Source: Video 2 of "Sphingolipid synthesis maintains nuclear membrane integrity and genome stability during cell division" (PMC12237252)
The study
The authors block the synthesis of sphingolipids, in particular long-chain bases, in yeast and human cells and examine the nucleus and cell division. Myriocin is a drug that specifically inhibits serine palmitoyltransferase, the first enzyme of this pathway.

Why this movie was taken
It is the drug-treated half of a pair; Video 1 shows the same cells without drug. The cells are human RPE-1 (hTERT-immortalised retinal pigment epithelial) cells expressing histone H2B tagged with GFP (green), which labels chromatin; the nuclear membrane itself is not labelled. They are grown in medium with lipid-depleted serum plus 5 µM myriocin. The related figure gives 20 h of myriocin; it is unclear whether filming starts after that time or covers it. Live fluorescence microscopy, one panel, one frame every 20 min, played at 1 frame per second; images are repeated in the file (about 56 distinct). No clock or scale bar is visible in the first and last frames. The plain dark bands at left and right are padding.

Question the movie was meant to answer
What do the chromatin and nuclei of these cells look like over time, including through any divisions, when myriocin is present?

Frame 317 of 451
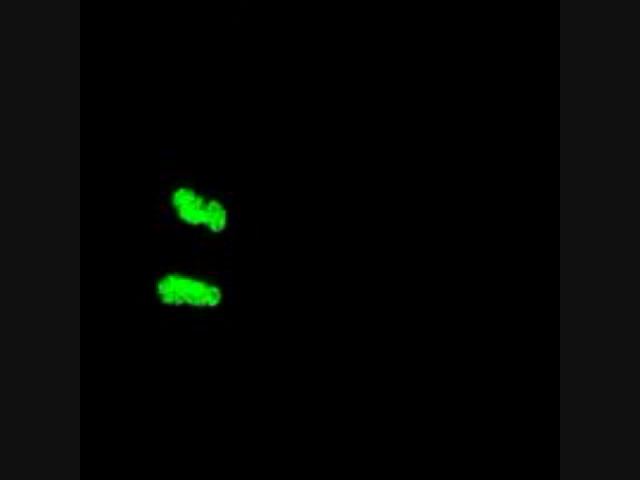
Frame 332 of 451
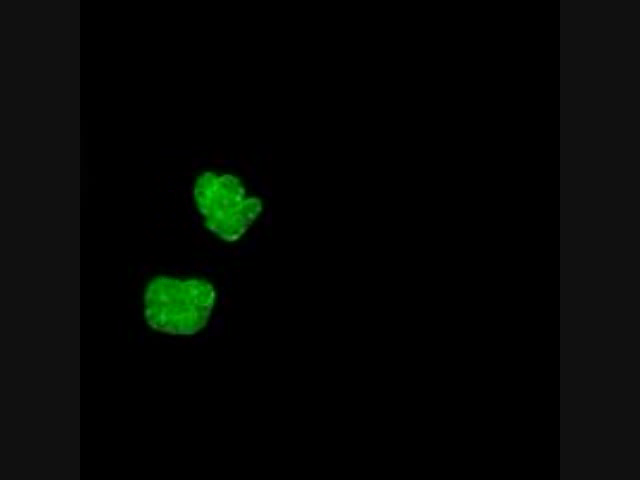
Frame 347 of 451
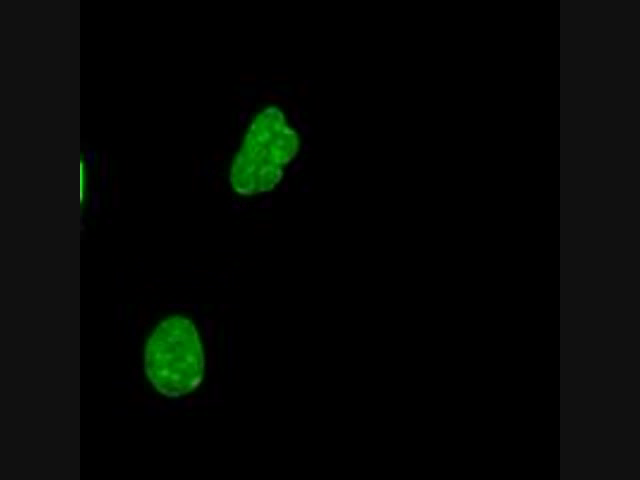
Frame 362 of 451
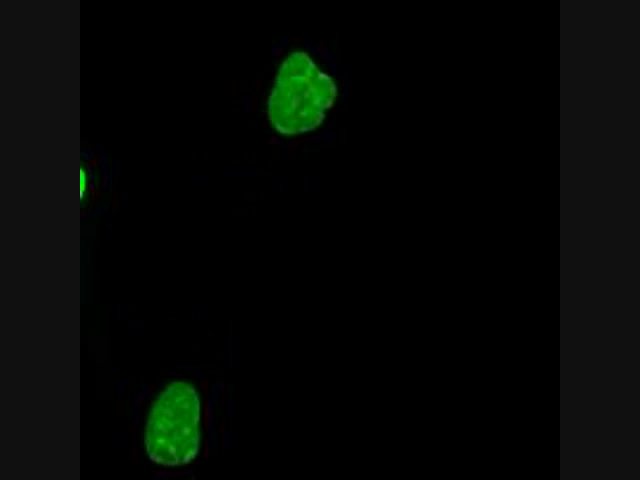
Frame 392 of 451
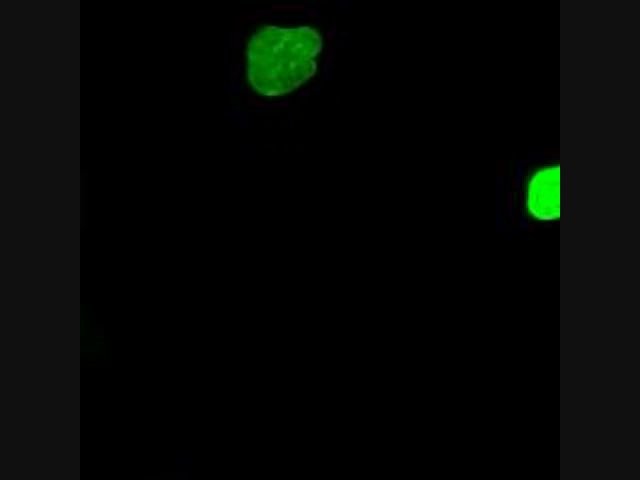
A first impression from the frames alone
Two sisters in the same drug reshape their nuclei very differently, and the difference is already present in the telophase chromatin. Seen: at 317 one chromatin set is an even bar and the other is pinched into two lobes. At 332 the pinched set has a deep side cleft and several lobes, while its sister is blocky. By 347 the sister is a smooth oval, but the pinched one stays lobed or notched to the end, about 2 h 40 min after segregation. Established: both inherit the same drug exposure and much the same lipid pool. Inference: lipid shortage alone does not set the outcome. It may act as a threshold that prevents recovery only when the chromatin starts out cleft, or the sisters may inherit unequal ER membrane or reassembly factors. Earlier notes report that untreated telophase masses were also notched but rounded out within one step.

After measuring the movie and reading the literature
Drug-treated sister nuclei differ: one lobed, one smooth
In one filmed division of a human cell starved of sphingolipid building blocks, the daughter whose separated chromosomes were pinched kept a lobed nucleus while its even-bar sister looked smooth for the hour it could be seen, but a second treated pair printed in the paper shows that an even start does not guarantee a smooth nucleus.

What cannot be decided here comes first: whether telophase shape sets nuclear shape needs many sister pairs, depth-matched controls and envelope or pole markers. This is one filmed treated pair, one control pair and one further treated pair in print.

When a human cell divides, each chromosome set must be wrapped in a new envelope and smoothed into an oval nucleus. The source paper shows that blocking long-chain-base synthesis makes many new nuclei misshapen. The first reader saw that the two treated sisters differ, and already do so at telophase.

The pixels confirm it. At telophase the upper set has a waist (solidity 0.897, notch depth 0.164 of its diameter), the lower is an even bar (0.953, 0.058). At 20, 40 and 60 min the nuclei read 0.933, 0.957 and 0.965 against 0.969, 0.981 and 0.977, in the same order at three thresholds. The smooth sister then leaves view; the lobed one was followed for 160 min. Against a strong reading, circularity no longer separates them at 60 min, and the cleft shrinks before a lobe and bleb reappear at frame 377.

In the untreated movie 2 of 2 telophase sets are notched (0.083, 0.124) and 2 of 2 are smooth one image later; one re-indents later to about 0.967. The treated notch was deeper, so drug and starting shape are confounded.

The idea that the cleft decides which sister fails is only partly supported. In Fig. 8e, the cleft sister ends lobed, but the even-bar sister also bulges: cleft to lobed 2 of 2, bar to lobed 1 of 2. About 60% of treated nuclei are abnormal in Fig. 6d, so if sisters behaved independently, about half of pairs would be discordant by chance; independence itself is untested, and Figs 8e and 8g show pairs with both sisters irregular.

What pinched one set is unknown. The deepest notch lies on the pole side (142 degrees from the sister), with a smaller one facing the midzone; control notches show no such rule. Chromosome sets bending around abnormal poles are published, as are doughnut telophases persisting in RPE-1. The source reports displaced centrosomes with myriocin and misaligned chromosomes on knockdown. Unequal inheritance of membrane was not measured.

The label-free movies contain divisions but do not resolve telophase chromatin. The paper prints sister differences without describing them in passages I read. My searches found no paired-sister analysis under sphingolipid loss, though they cover titles and abstracts only. I judge this real, most likely variable penetrance, with a modest testable idea.

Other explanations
1. Pole, aster or organelle imprint on one chromosome set. For: deepest telophase notch on the pole side, 142 degrees from the sister; next-step cleft at 138 degrees; chromosome bending round poles giving misshapen nuclei is published; centrosomes are displaced from the envelope after myriocin. Against: a second notch at 33 degrees makes it a waist; control deepest notches lie at 5 and 113 degrees, so pole-side position is not general; no pole marker. About 15-20%.
2. Misaligned chromosomes before anaphase leave one mass irregular. For: SPTLC1/2 knockdown gives misaligned chromosomes in about 50-60% of cells (Fig. 9h). Against: that is knockdown after a G2 arrest, and one metaphase image every 20 min cannot show it here. About 10%, overlapping rival 1 and the main account.
3. Ordinary G1 or migration deformation. For: a control daughter re-indents (0.967) and the treated parent dents at 107 (0.965). Against: the treated nucleus is lobed in every post-mitotic image, with several notches. About 10%.
4. Viewing angle in a single 2D view. For: no z information. Against: lobes persist over eight images as the nucleus turns. About 5% for the lobing; higher for the telophase pinch itself.
5. Unequal inheritance of ER, lamina or reassembly factors: not measured, nothing for or against. About 5%.
6. Unequal DNA content: GFP totals differ by about 3% at +20 min; unlikely, though display scaling limits it.

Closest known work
Nearest opened: PMC12237252 (source, passages read): same drug, cells and phenotype. PMC12669695 (passages opened): Aurora A inhibition lets NuMA accumulate at poles, segregated chromosome sets bend around them and nuclei stay misshapen (circularity and solidity over time in HeLa; bending also in hTERT-RPE1). Same: telophase chromosome shape carried into nuclear shape. Differs: no lipid depletion; no sister comparison in the passages read.
PMC7072206 (passages opened): excess TPX2 in hTERT RPE-1 gives doughnut chromatin from telophase that persists as doughnut nuclei. Same: persistence. Differs: cause and shape.
PMC4350100 (passages opened): YB-1 knockdown, defective envelope reassembly at telophase, lobulated nuclei, improved by low nocodazole. No sister comparison seen.
Abstract only: PMC6548778 (H2O2 in mitosis alters nuclear shape); PMC8491657 (fly neural stem cells, programmed sibling nuclear asymmetry).
Left as new: only the within-pair comparison under sphingolipid loss, n = 1 filmed pair.

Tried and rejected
Threshold or brightness artefact: rejected, same sister order at three relative thresholds. Repeated frames: one frame used per 20 min hold. Circularity: came out against the contrast after 60 min (0.895 v 0.898; lobed nucleus 0.916 at 2 h); elongation dominates it, so solidity and notch depth were used, and this choice is stated. Bright lobed neighbours and the micronucleus at 422-437: ancestry unseen, not counted. Gross unequal DNA: not supported. Video 4: chromatin hidden in bright rounded cells. Video 3: my first sample covered only the first third and missed a division; a brightness scan found it near frame 841, but telophase outline is not resolved. Pole-side notch as a general rule: control notches do not show it. Different magnification of the H2B movies: depths normalised to object diameter.

